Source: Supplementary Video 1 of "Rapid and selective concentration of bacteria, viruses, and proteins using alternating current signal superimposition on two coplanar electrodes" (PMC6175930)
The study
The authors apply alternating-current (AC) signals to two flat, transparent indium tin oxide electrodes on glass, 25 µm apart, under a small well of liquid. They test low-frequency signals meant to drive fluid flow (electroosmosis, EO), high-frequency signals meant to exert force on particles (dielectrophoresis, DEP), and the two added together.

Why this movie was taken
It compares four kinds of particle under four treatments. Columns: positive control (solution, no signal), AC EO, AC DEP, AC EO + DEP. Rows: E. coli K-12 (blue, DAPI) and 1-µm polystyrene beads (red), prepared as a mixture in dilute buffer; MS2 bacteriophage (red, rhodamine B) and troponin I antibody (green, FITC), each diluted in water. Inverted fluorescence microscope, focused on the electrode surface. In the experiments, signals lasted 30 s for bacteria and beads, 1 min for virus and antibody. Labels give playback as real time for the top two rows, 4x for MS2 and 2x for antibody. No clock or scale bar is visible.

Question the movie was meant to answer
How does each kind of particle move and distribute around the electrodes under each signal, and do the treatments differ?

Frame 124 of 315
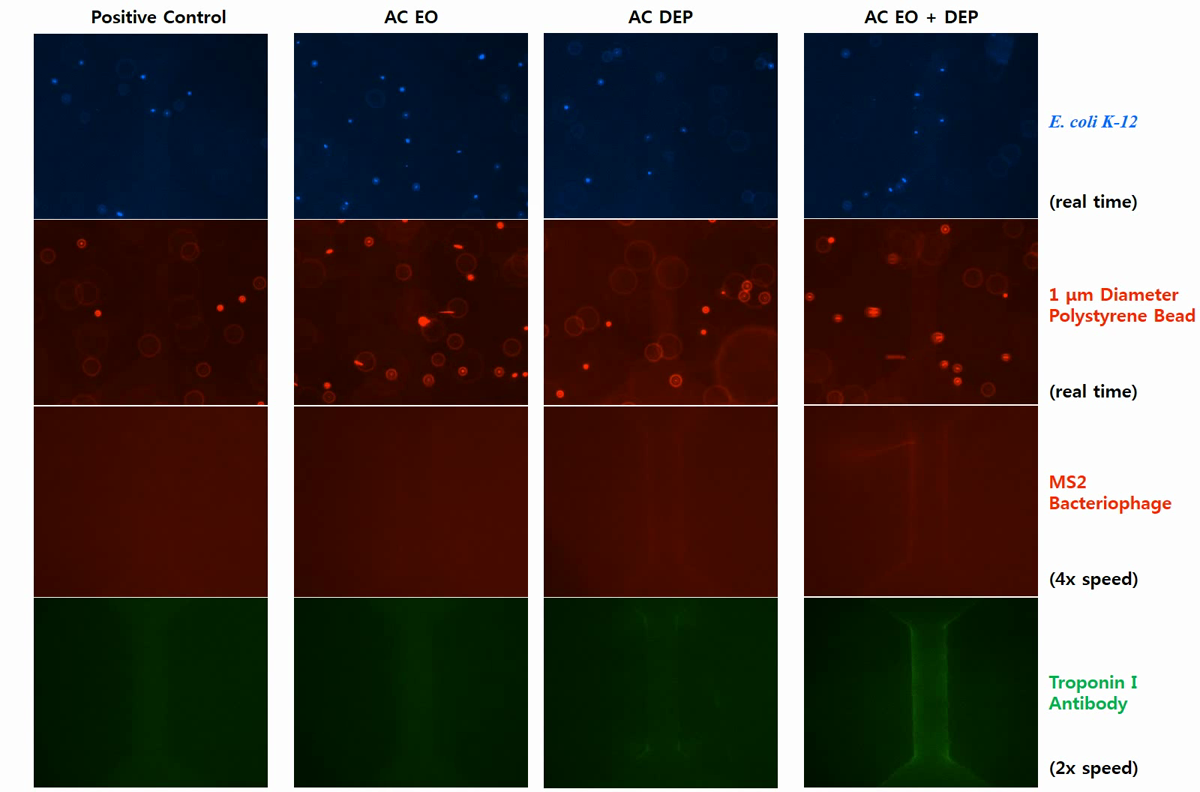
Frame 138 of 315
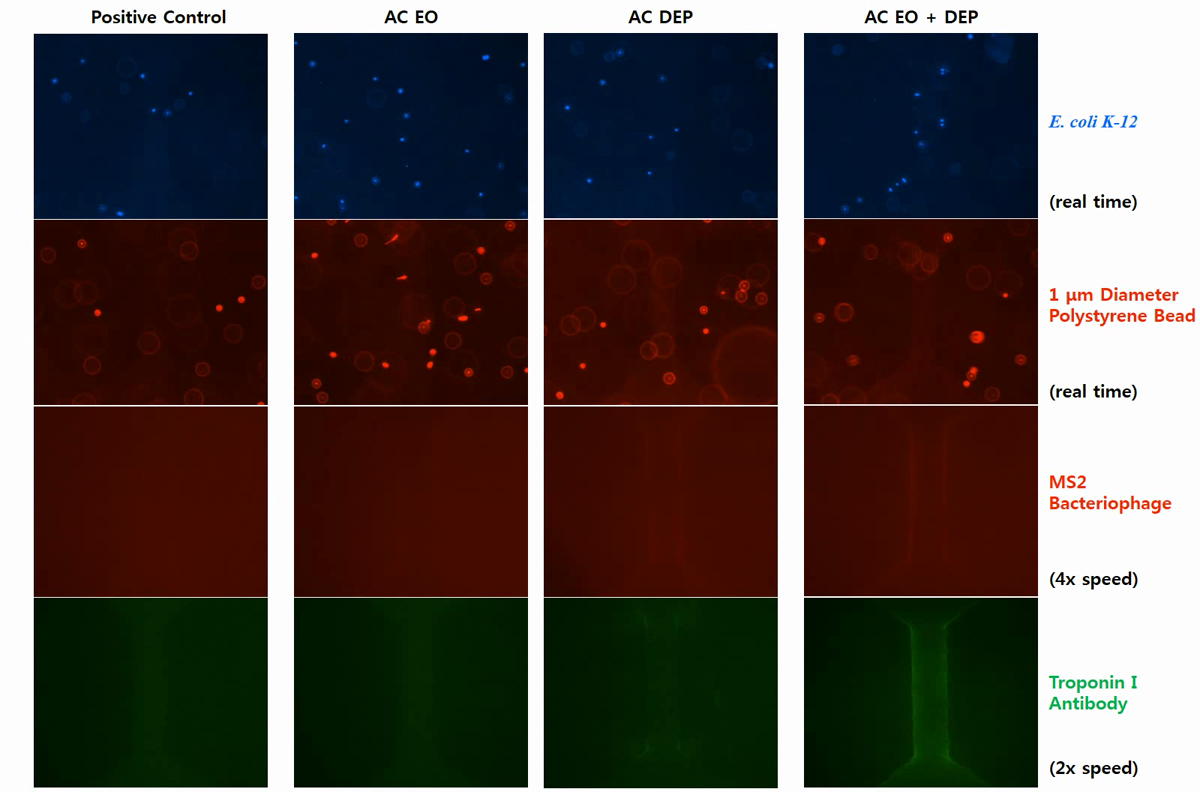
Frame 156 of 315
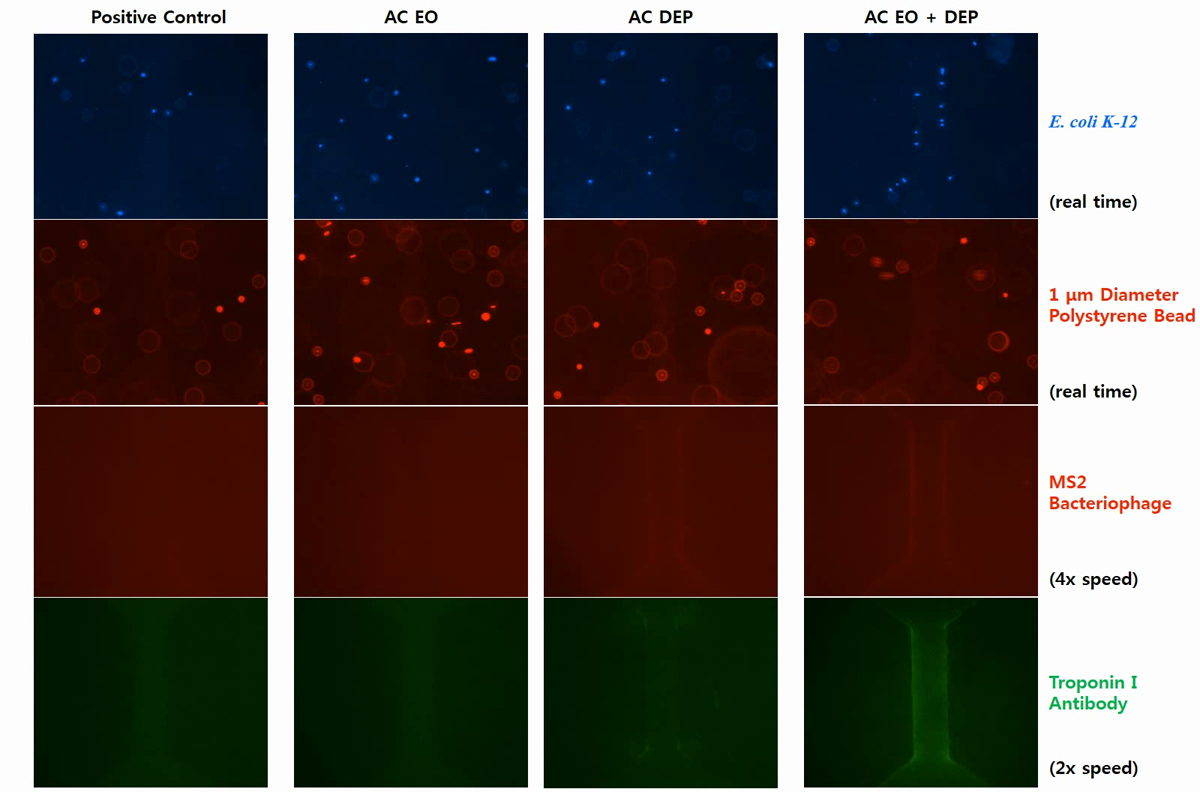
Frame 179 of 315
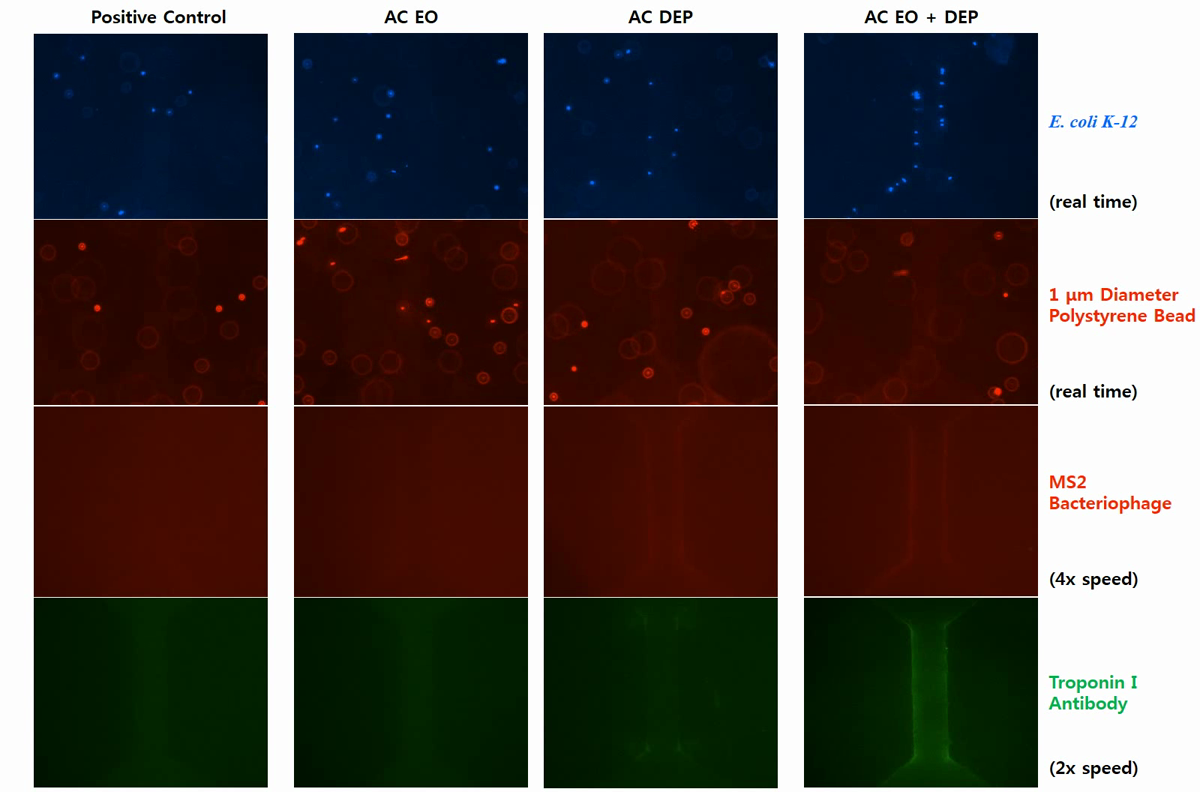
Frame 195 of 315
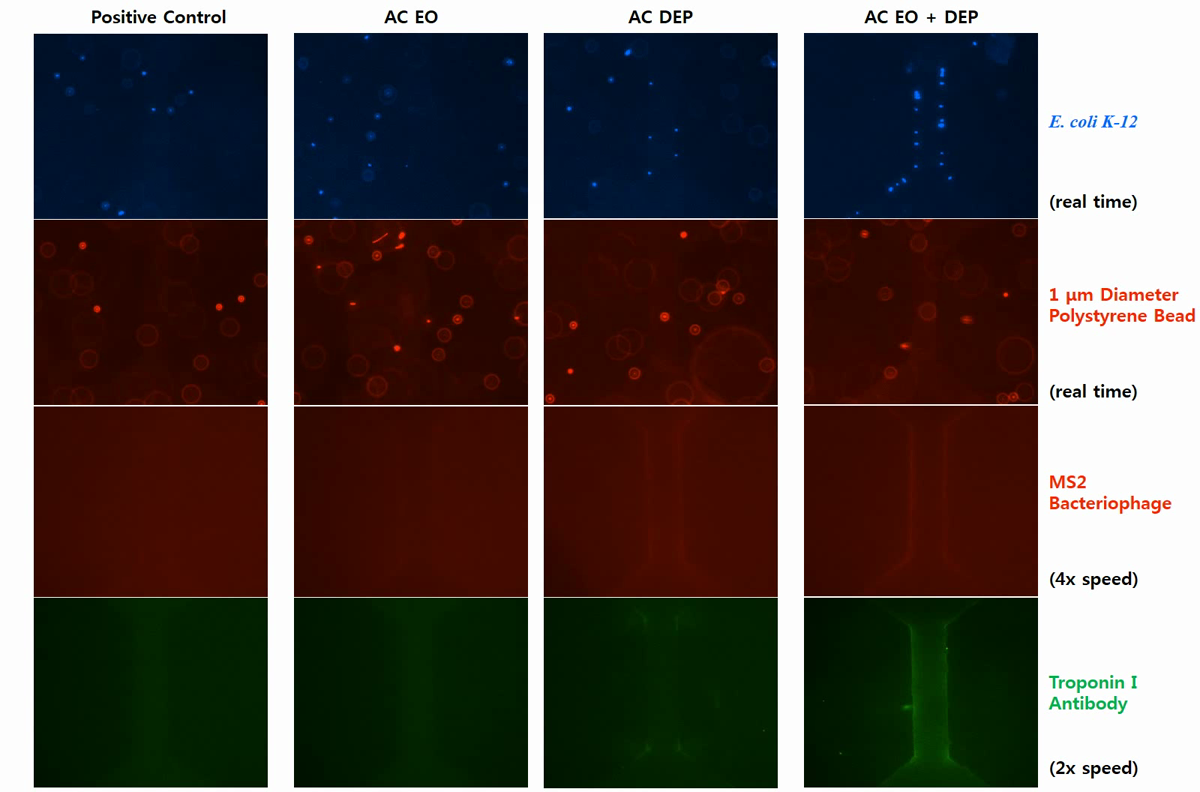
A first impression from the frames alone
One mixture is sorted: E. coli are held at the electrode edges while beads of similar size pass through. Frames: E. coli build up to roughly thirty resolvable spots on the straight edges and flares and keep their places. Beads descend over the gap, streak outward and line no edge. Knowledge: a conductive interior behind a thin membrane can give positive DEP in dilute buffer, while polystyrene can be weakly or negatively polarised at high frequency. Inference: the superposed signals act as a continuous sorter, with flow supplying both particles and the field holding only one. The clip does not show whether cell interior, surface charge or adhesion sets the difference.

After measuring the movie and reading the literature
Electric fields catch bacteria but not plastic beads
When a stirring signal and a gripping signal are applied together, E. coli stop on the electrode edges while 1-µm plastic beads are swept outward past them without staying, which is the result the paper set out to show.

First, what the clip cannot test: killed cells, frequency or conductivity, both colours in one field, height-matched particles, and release. The cause is therefore inferred.

The first reader is right about the pixels. In the one E. coli clip under the combined signal, cells collect on the two straight electrode edges and the flares. Straight-edge spots rise from 2 at frame 103 to 21 at frame 281; whole-panel spots reach 30. By the same count DEP alone reaches 6, EO 2 and no signal 1. Linked tracks give 13-14 cells held and 2-5 passing, so holding is strong but not complete.

In the one bead clip, beads are thrown outward and none stays: 0 held of 20-26 outward passages, and 0 of 23 edge contacts lasts 30 frames, the longest 19. The dwell test finds 14 long-held E. coli sites and one stuck bead under EO alone. Against this, one bead site reaches 31 frames if the edge is shifted and the threshold lowered, and slow-moving control E. coli also pass the dwell test (4 sites), so it means little without the build-up over time.

The best explanation is that low-frequency flow carries both particles inward while the high-frequency field attracts bacteria and repels polystyrene. The paper calculates opposite polarisation at 2 MHz (Fig. S1a) and the resulting forces (Fig. 5).

Four points narrow the interpretation. Beads often cross the edges as defocused rings and sharpen only farther out. This fits repulsion, but equally fits beads riding higher, so the reader's depth-matched test is not met. 'Continuous sorter' is too strong for a still well with no outlet. Different exposures with one camera suggest separate takes, so the sorting is inferred across recordings. Adhesion after capture is open, because the clearing near frame 286 is a splice. Flow also looks slower in the EO-only takes for both cells (1.0 against 2.4-4.3 px/frame) and beads (1.6-2.2 against 3.1-4.7). That weakens the EO comparison, but not cells against beads under one signal.

None of this is new. Selective capture of E. coli against 1-um beads is in the abstract, in Fig. 3 and in Fig. 4b, about 128 bacteria against essentially no beads. The text cites this very movie for the mechanism. The nearest other paper opened, PMC9048846, separates S. aureus from beads by DEP. The finding is real and is the paper's headline result, so interest as a discovery is low.

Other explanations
1. Beads pass higher than the cells, so the height difference rather than the sign of DEP explains part of the contrast (10% as main cause, 40% as contributor). For: defocused rings over the edges. Against: EO alone does leave one bead stuck at the gap edge, so beads can reach that plane; and repulsion itself would raise beads. Not separable here.
2. Non-specific adhesion as sole cause (5%). Against: EO alone gives only 1-5 edge cells after frame 103, without build-up. Sticking after DEP capture stays possible (about 30%), since no release is shown.
3. Unequal flow between takes inflates the EO comparison (about 40% as contributor). Median speed beside the gap, px/frame: E. coli EO 1.0 against 2.4-4.3 in EO+DEP (2-5 cells only); beads EO 1.6-2.2 against 3.1-4.7 in EO+DEP. Both kinds move faster in the combined takes. This cannot explain cells against beads within EO+DEP.
4. Low-frequency field does the trapping (3%). Against: no build-up in EO alone.
5. Shape or volume rather than sign of polarisation (5%). Not separable here.
6. Splice or compression artefact (under 2%). Duplicate frames and splices exist, but build-up spans about 180 frames.

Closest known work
PMC6175930 (opened; the source): same particles, signals, movie and explanation. Left over: only my passage and hold counts, the slower flow in EO-only takes and the defocused bead crossings.
PMC9048846 (opened in part; nearest other paper): S. aureus and PS/ZnO/silica beads separated by frequency-chosen DEP. Same principle; different species and electrodes, and no superposed EO in the passages read. There, in lower-conductivity media, 1-um PS is predicted positive below about 1 MHz, so bead repulsion depends on medium and frequency.
PMC4029698 (search abstract only): smaller PS beads collected at electrode edges by positive DEP, larger ones repelled; no bacteria in the abstract.
PMC4085094 (search abstract only): DEP-assisted bacterial identification by Raman; no bead sorting in the abstract.

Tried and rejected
Switch-off release: the end is a splice. Bead trapping at edges: count, persistence map and dwell test find none in EO+DEP apart from one 31-frame site with shifted edge and low threshold; the map and dwell test do find the held E. coli and a stuck bead in EO. Beads at the same height as cells: looked for, not shown. Repeat in the other movie: simulation. Absolute speeds: not computed, frame rate not shown. My earlier wording that all panels are still until about frame 105 was wrong: onset differs between panels.

